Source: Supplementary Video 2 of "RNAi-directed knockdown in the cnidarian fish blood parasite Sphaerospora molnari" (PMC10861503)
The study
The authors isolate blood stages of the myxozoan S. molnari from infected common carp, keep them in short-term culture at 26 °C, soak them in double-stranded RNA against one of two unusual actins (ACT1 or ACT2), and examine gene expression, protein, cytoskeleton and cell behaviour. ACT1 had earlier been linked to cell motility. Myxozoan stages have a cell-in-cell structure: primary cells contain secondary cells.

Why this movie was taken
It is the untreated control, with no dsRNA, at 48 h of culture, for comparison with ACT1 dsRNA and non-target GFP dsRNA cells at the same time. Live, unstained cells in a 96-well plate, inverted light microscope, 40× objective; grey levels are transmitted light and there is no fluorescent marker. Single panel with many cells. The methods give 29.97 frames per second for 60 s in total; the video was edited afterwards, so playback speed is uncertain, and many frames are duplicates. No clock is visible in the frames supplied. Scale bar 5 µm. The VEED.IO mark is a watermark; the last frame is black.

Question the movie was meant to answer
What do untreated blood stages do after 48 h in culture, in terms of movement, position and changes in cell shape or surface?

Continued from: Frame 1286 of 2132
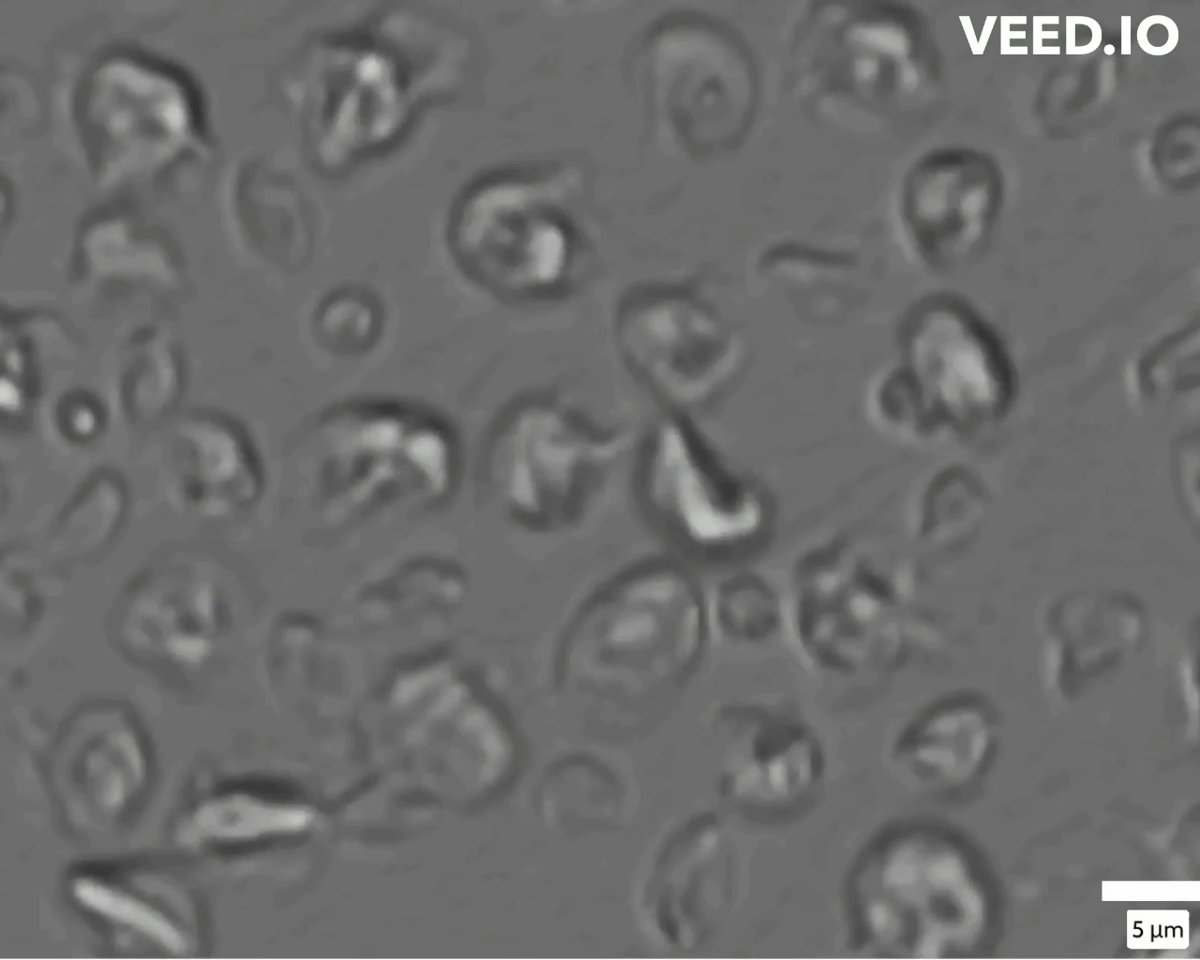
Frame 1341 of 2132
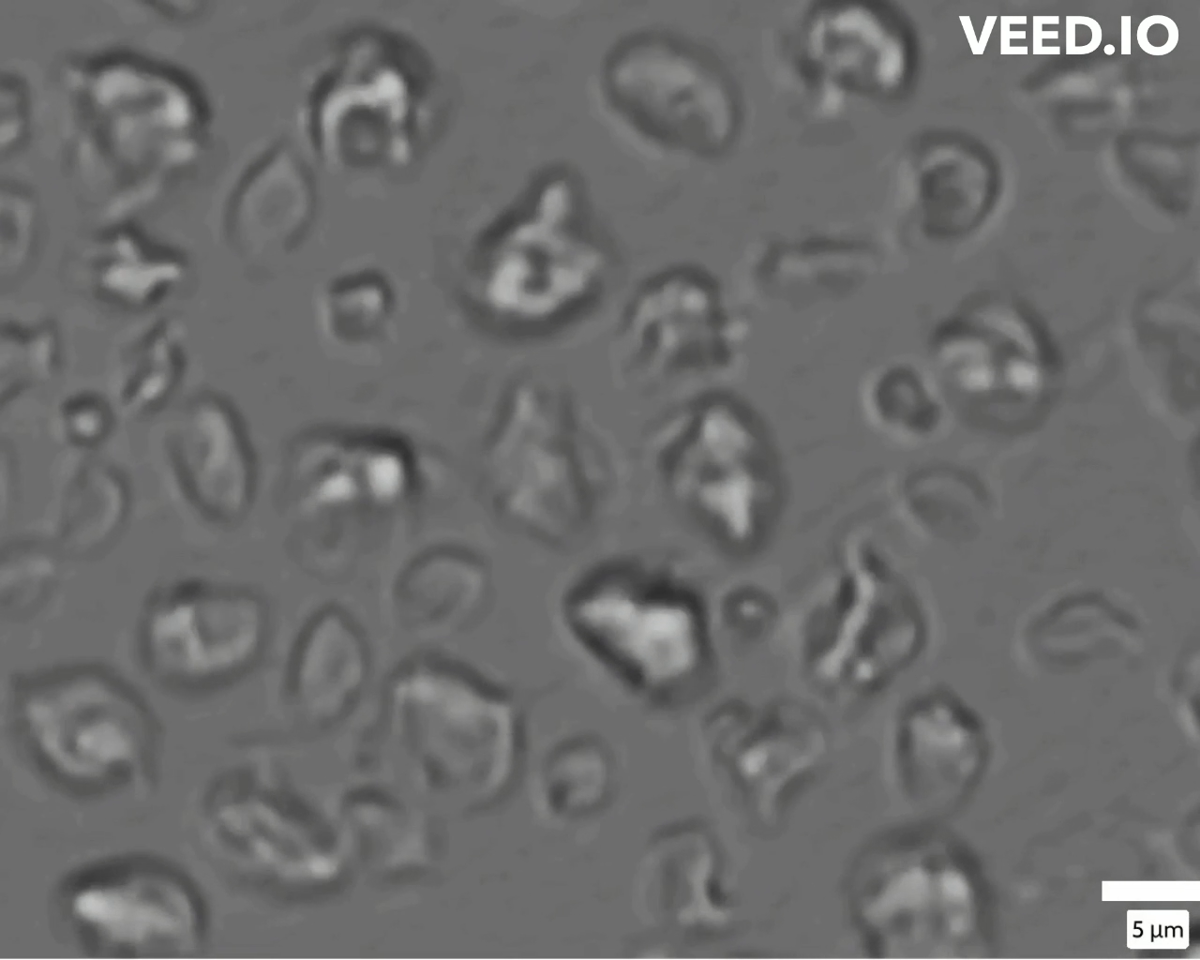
The parasites keep remodelling, and one primary cell shows how fast a change of form can be. The cell below the central pair lengthens and flattens into a broad, faint form, then within about 10 frames gathers into a dense, dark-edged body with a short tail, and ends angular. Contraction of an actomyosin cortex could thicken the cell and strengthen refraction at its edge; a myosin inhibitor is known to stop these cells moving (PMC5159882). A flat cell turning edge-on would look similar. The small round neighbour stays sharp and nearly in place, arguing against a general focus change.

The central cell loses its contact above and opens while a bright inclusion, possibly a secondary cell, shifts within. The large cell above the pair raises a blunt projection containing bright material, so this protrusion probably carries cytoplasm rather than only folded membrane.

A small round cell at upper left becomes triangular, flattens, rounds and then squares off, so even small stages remain active. The dark sphere and knob stay put as their neighbour shifts away, consistent with weak adhesion.

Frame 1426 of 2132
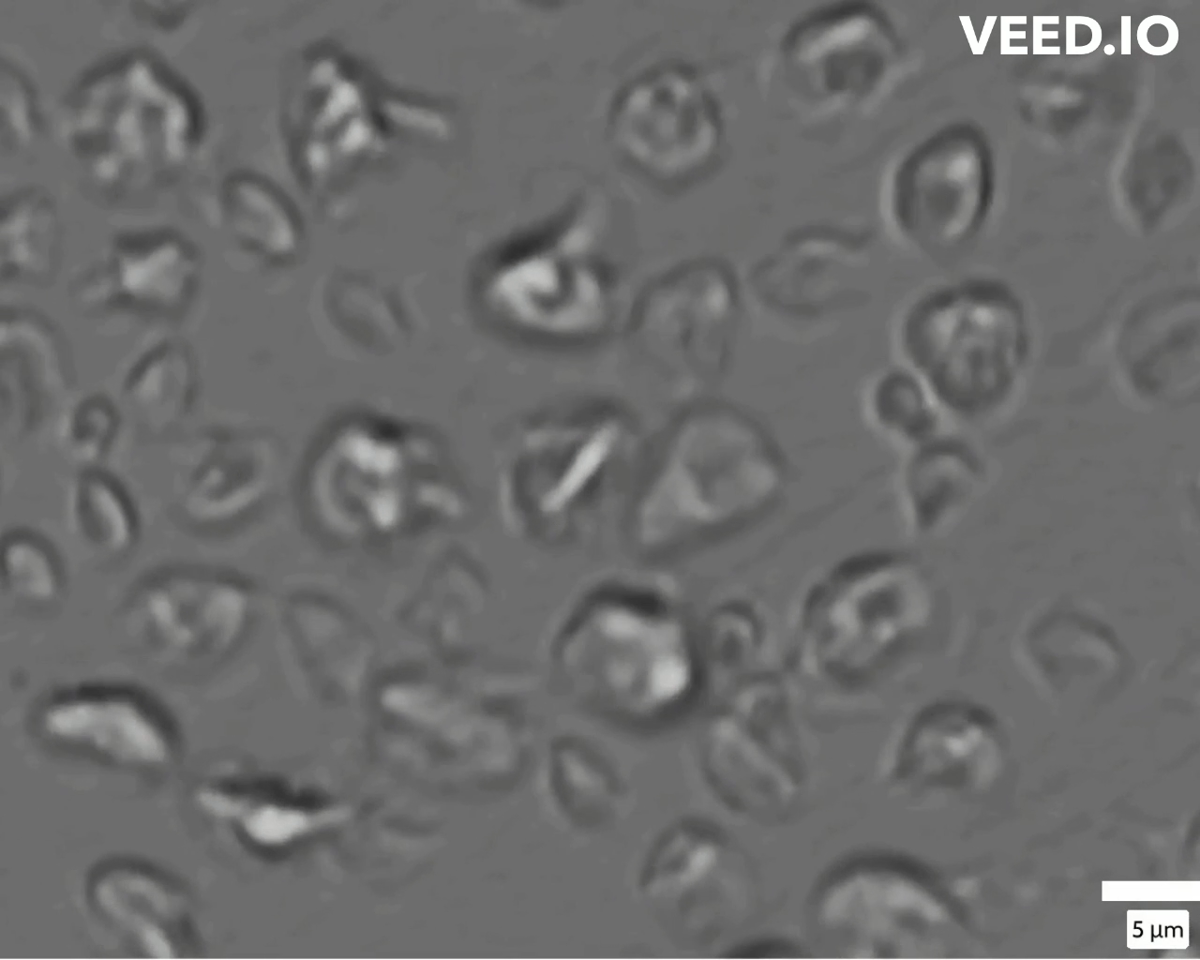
One cell now shows the tumbling of these parasites directly. In the left cell of the central pair, the faint polygon narrows to a bright bar, and the whole bar then turns by about 140° in one direction within roughly 55 frames, pivoting on the spot. Because it keeps its length as it turns, it is best read as a flat cell, or its thickened ridge, rotating with the body; a fold sweeping across a stationary cell is less likely. Its right partner meanwhile bends, thins and spreads into a broad triangle. Earlier work attributes such turning to folds pushing on the surrounding fluid (PMC5159882), though the pushing fold is not clear here.

The cell below them reopens from its dense form within one step, then becomes a wedge, an oval and a dense round body.

A large cell near the upper left draws a curved tail out into a slim, straight projection over some 25 frames, which then shortens and thickens. The cell above the pair tapers its blunt projection to a thin flap, as if cytoplasm had withdrawn from it. Net travel is still slight.

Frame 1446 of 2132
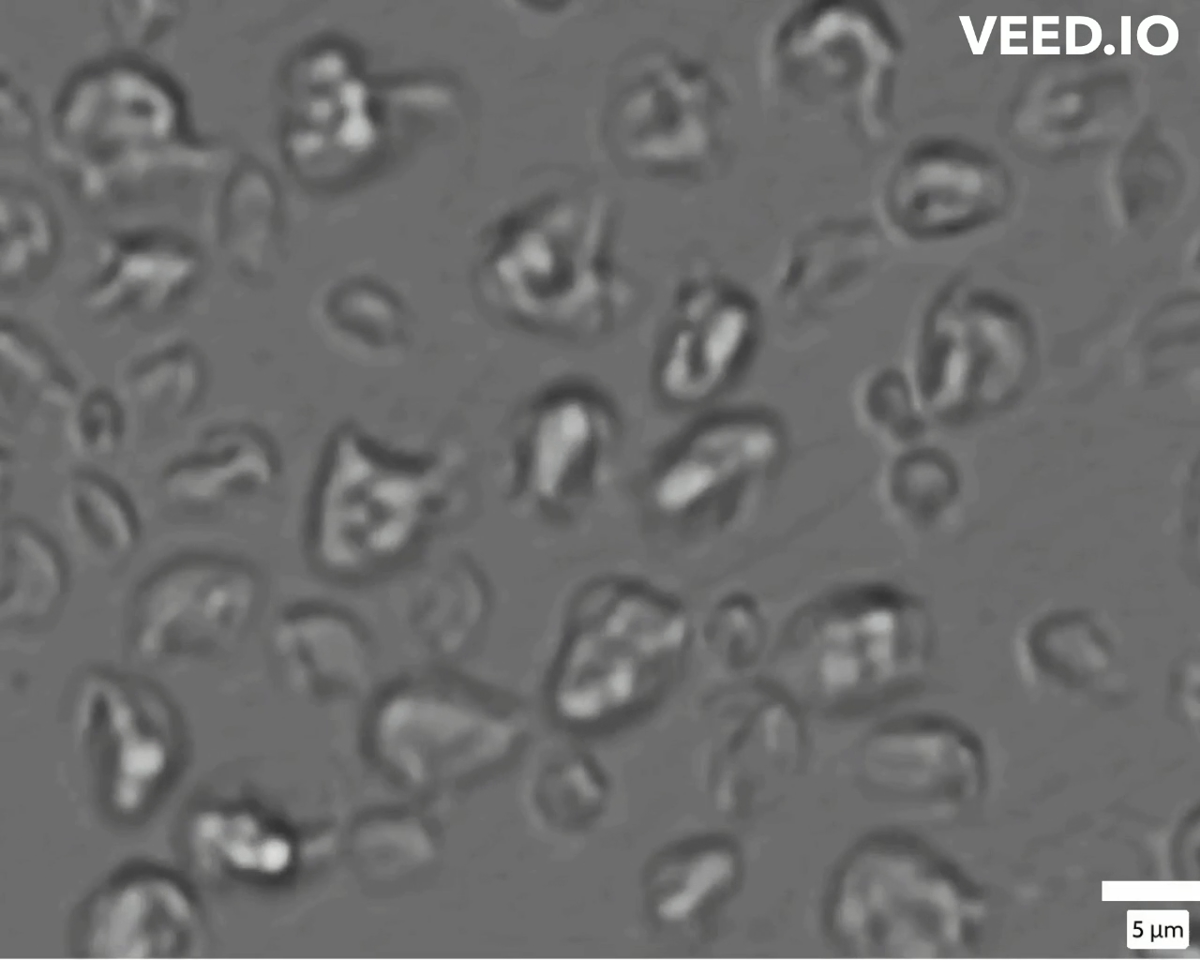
The parasites continue to swap forms, and the clearest changes now involve what the primary cells carry inside. Below the central pair, the dense, dark-capped cell first narrows to an oval, then lengthens into an angular body, as its single bright mass resolves into several rounded lumps. These could be secondary cells or granules redistributed as the cortex relaxes, although rotation may simply bring them into view. The pale cell to its lower left gathers into a teardrop pointing toward it.

Both cells of the central pair compact, as does a pale cell just above them, while a small upper-left cell fades and flattens, so a shared focus shift is an incomplete explanation. In the left cell of the pair, the bright bar broadens into a rounded block and almost stops swinging, as if the flat cell were now rolling about its long axis and showing more of its face; thicker cytoplasm or an inner cell coming into view would look similar.

The large cell left of the pair raises a sharp horn beside a concave edge, suggesting local protrusion next to contraction. The slim upper-left projection bends slightly but persists, and cells barely travel.

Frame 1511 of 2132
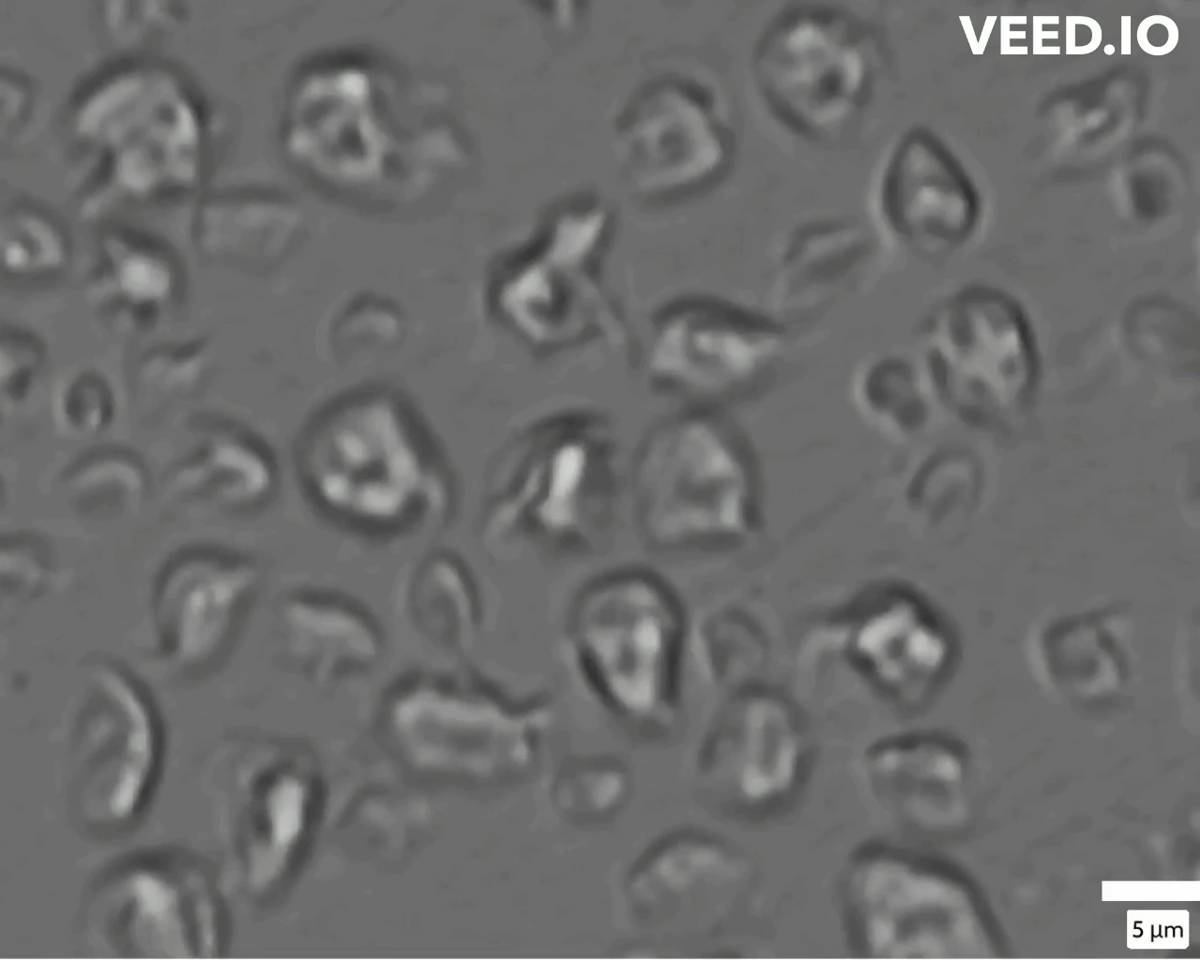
The parasites keep protruding without gaining ground. The pale teardrop cell below the central pair draws its tip into a long, curving tail, then shortens it to a block with small horns. The tail stays on the same side for some 50 frames, yet the cell body hardly advances. That fits cells which, in earlier work, sink to the well floor but neither attach to it nor use it for traction (PMC5159882); so lasting a tail is notable where folds usually come and go within a second.

The cell just above the pair turns from an oval into a three-pointed star and then a spindle; several cortical regions can evidently extend together, which simple rotation explains poorly. The large cell left of the pair pushes bright contents into an arm and withdraws it, ending rounded.

The slim upper-left projection broadens into a flap with a bright ridge, then a pale lobe, so it was probably the folded edge of a membrane sheet rather than a rod. Likewise, the right cell of the pair loses its bright bar as it opens into a broad dome, most simply by turning from edge-on to face-on.

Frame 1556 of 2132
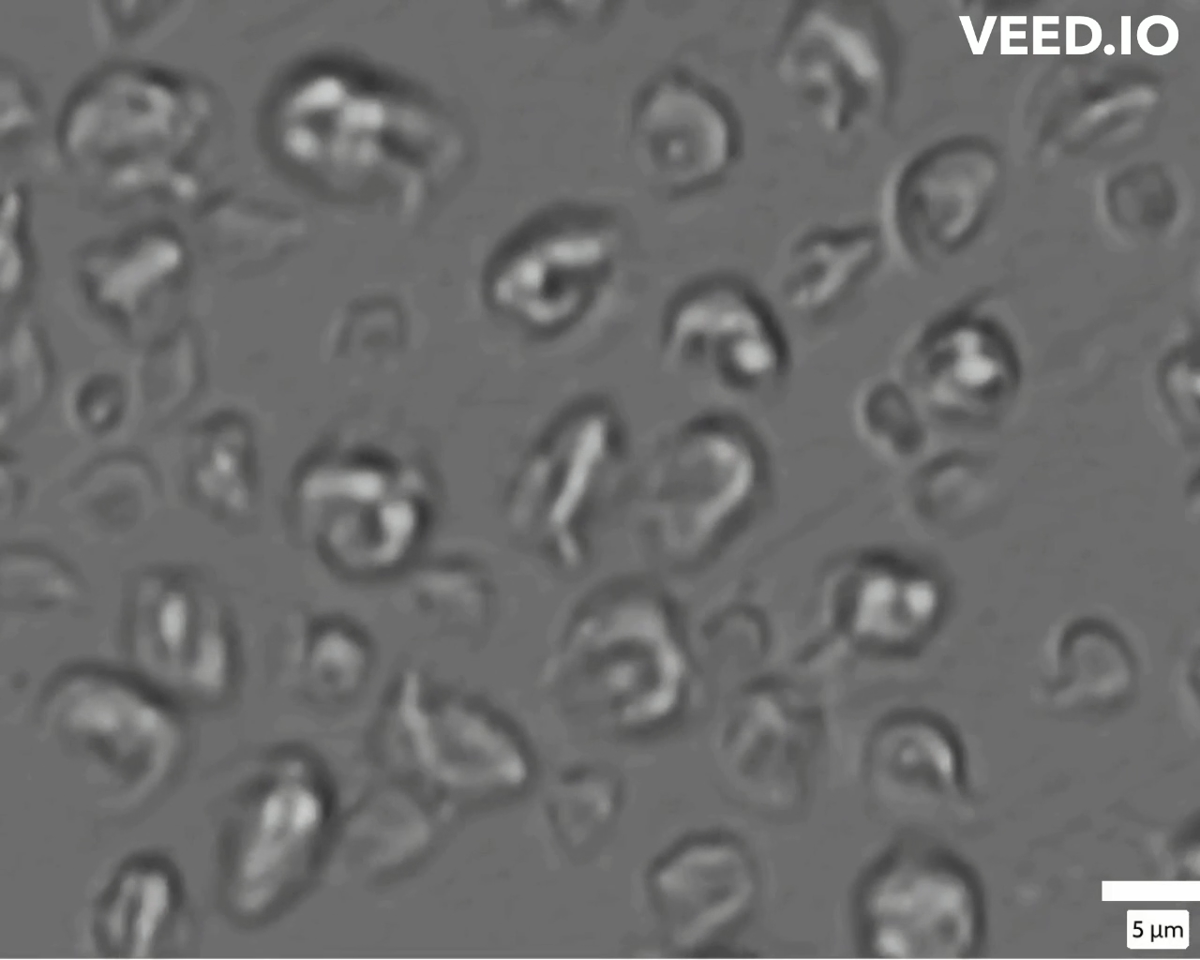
The parasites keep folding and turning, while rounded contents ride along inside. In the cell just above the central pair, a compact bright body appears at one end, is lost within a bar as the cell swings upright, then reappears at the lower end and stays as the cell opens into an arch. It could be a secondary cell passing in and out of view, though a granule or thickened cytoplasm would look similar.

The left cell of the pair keeps a slender bright ridge that rocks about 55° one way and back within some 40 frames, briefly forking at its base. Such reversals are what fold-driven tumbling should give, because each new fold pushes from another place and changes the direction of turning (PMC5159882). The fork and the fine threads beside it are probably folds at the cell's edge.

Protrusion sites vary in persistence: the cell right of the one below the pair sends out, shortens and thins a tail on the same flank, whereas the former teardrop cell loses its horns and raises a spike elsewhere, so its polarity was not fixed. Cells still travel little, and the dark sphere and knob stay put.

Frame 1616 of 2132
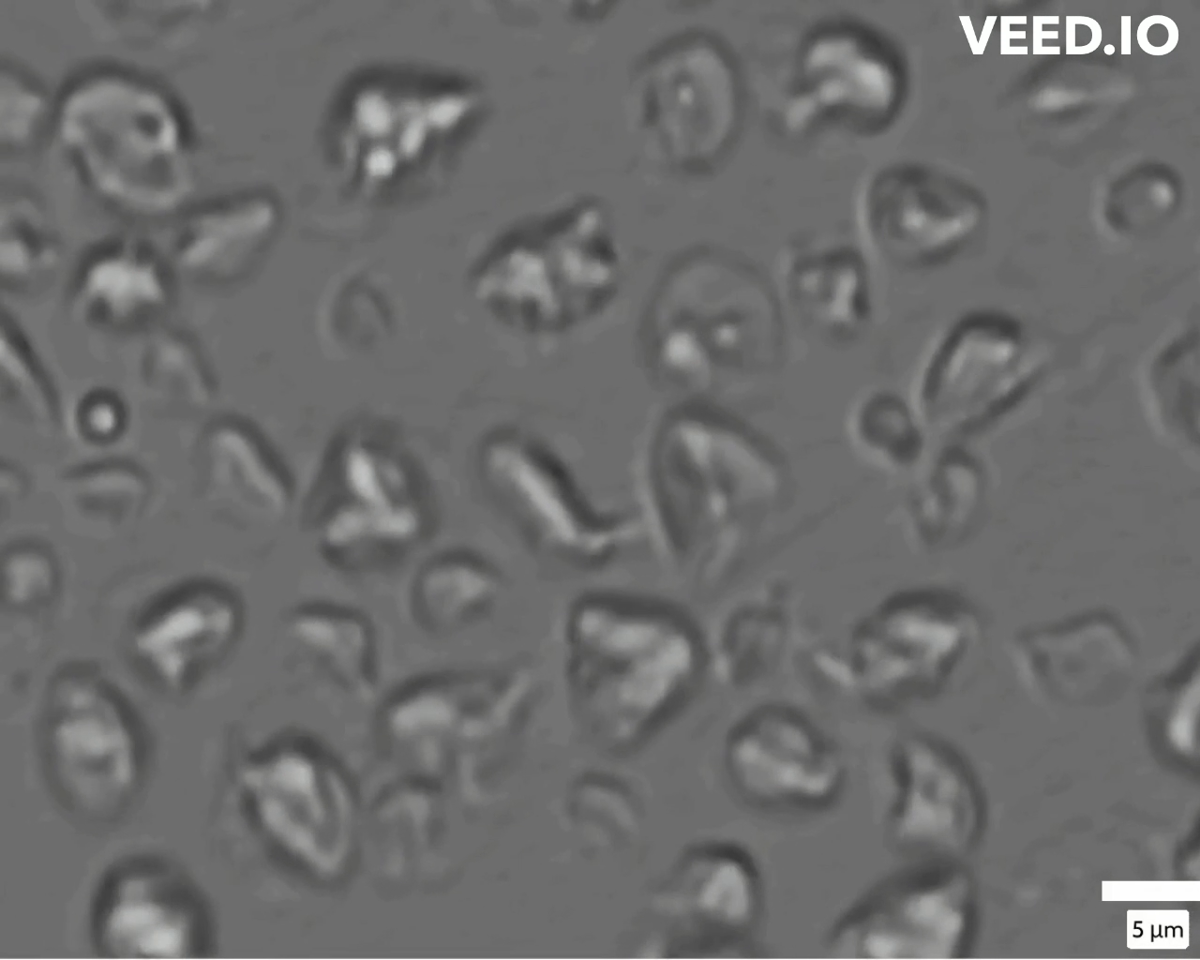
The parasites go on spreading and refolding, and one primary cell now shows its cargo more clearly. The cell above the central pair narrows until its lower end touches the right cell, flattens into a faint disc, gathers into a spindle, then flattens again, revealing two rounded bodies, one bright. A bright body is visible in both thick and thin states, which favours an inner cell or granule over thickened cytoplasm, though only a nuclear stain could identify it.

The right cell of the pair stays a thin dome for several steps before condensing into a leaf, so a spread face can be held for a while, whether by a balance of actin assembly and cortical tension or because the cell has paused in its turning. Its left partner's ridge turns through roughly 65° over the interval, hesitating and slipping back a little on the way, and ends with a fine thread reaching toward the right cell. That fits whole-cell turning by repeated small pushes.

The former teardrop cell loses its spike, spreads raggedly, reaches toward the cell below the pair, then pulls back. Travel remains slight.

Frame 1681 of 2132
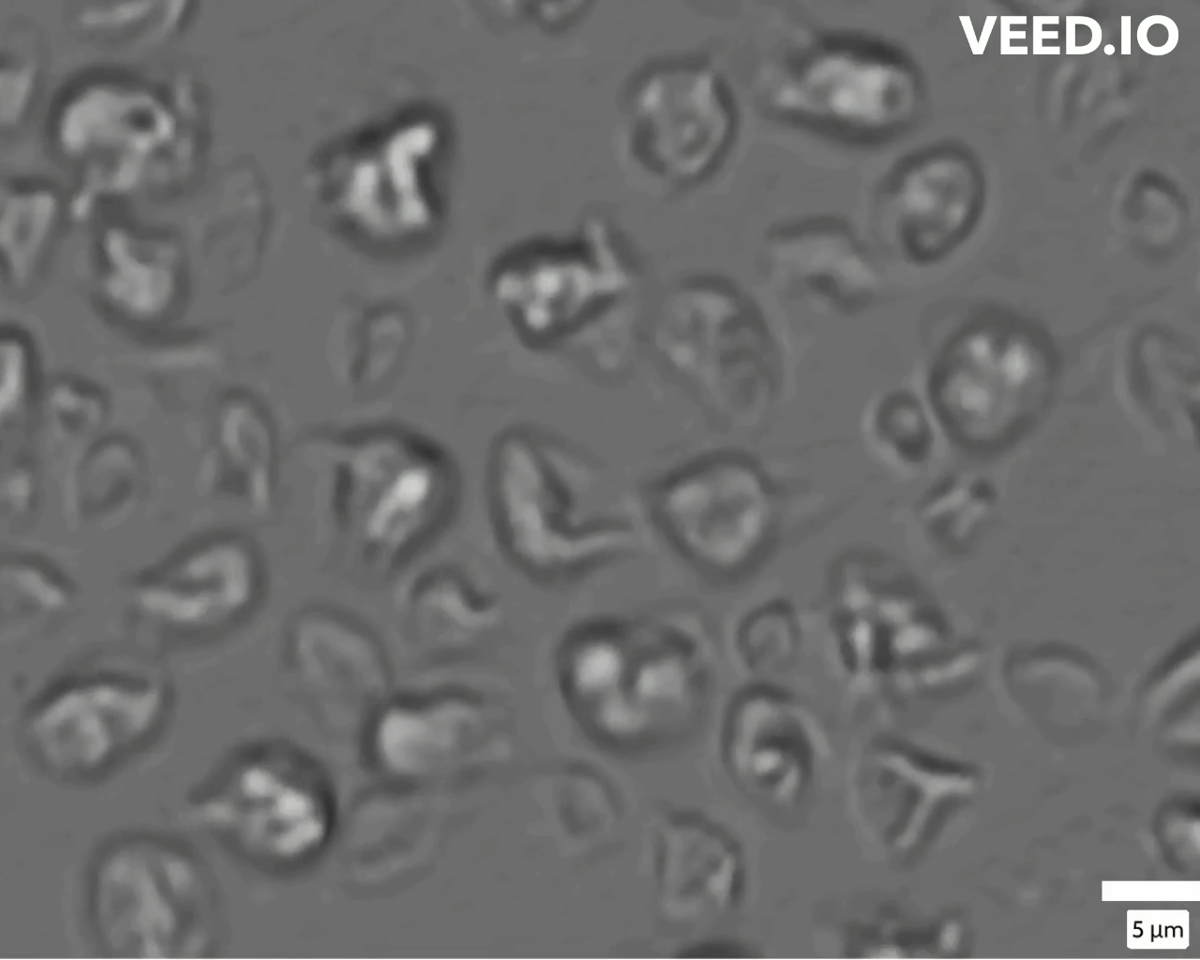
The parasites are folding thin membrane sheets while keeping most of their contents in a compact body. The large granular cell at upper left thins into a pale flap on one side, its bright lumps lined up at the opposite edge, then contracts abruptly into a dense, branched form. The large cell below it keeps its lumps clustered while a faint sheet spreads from its lower flank and a forked tip forms above. Probably, actin drives a nearly organelle-free margin outward as the cortex holds the granules or secondary cells back.

In the left cell of the central pair, the bar rocks back by almost 60° within about 20 frames and then forward again, opening into an L whose foot keeps pointing toward its partner. The cell is therefore still turning to and fro, and the L suggests that it is also bent, with a fold standing out at one end. Near the lower right, another cell ends with three ridges meeting inside a faint outline.

In the pale cell above the pair, the brighter "rounded body" flattens to a bar and fades, so it too may have been a fold. The cell below the pair rounds up around distinct bright bodies, which remain better candidates for secondary cells. Travel stays slight.

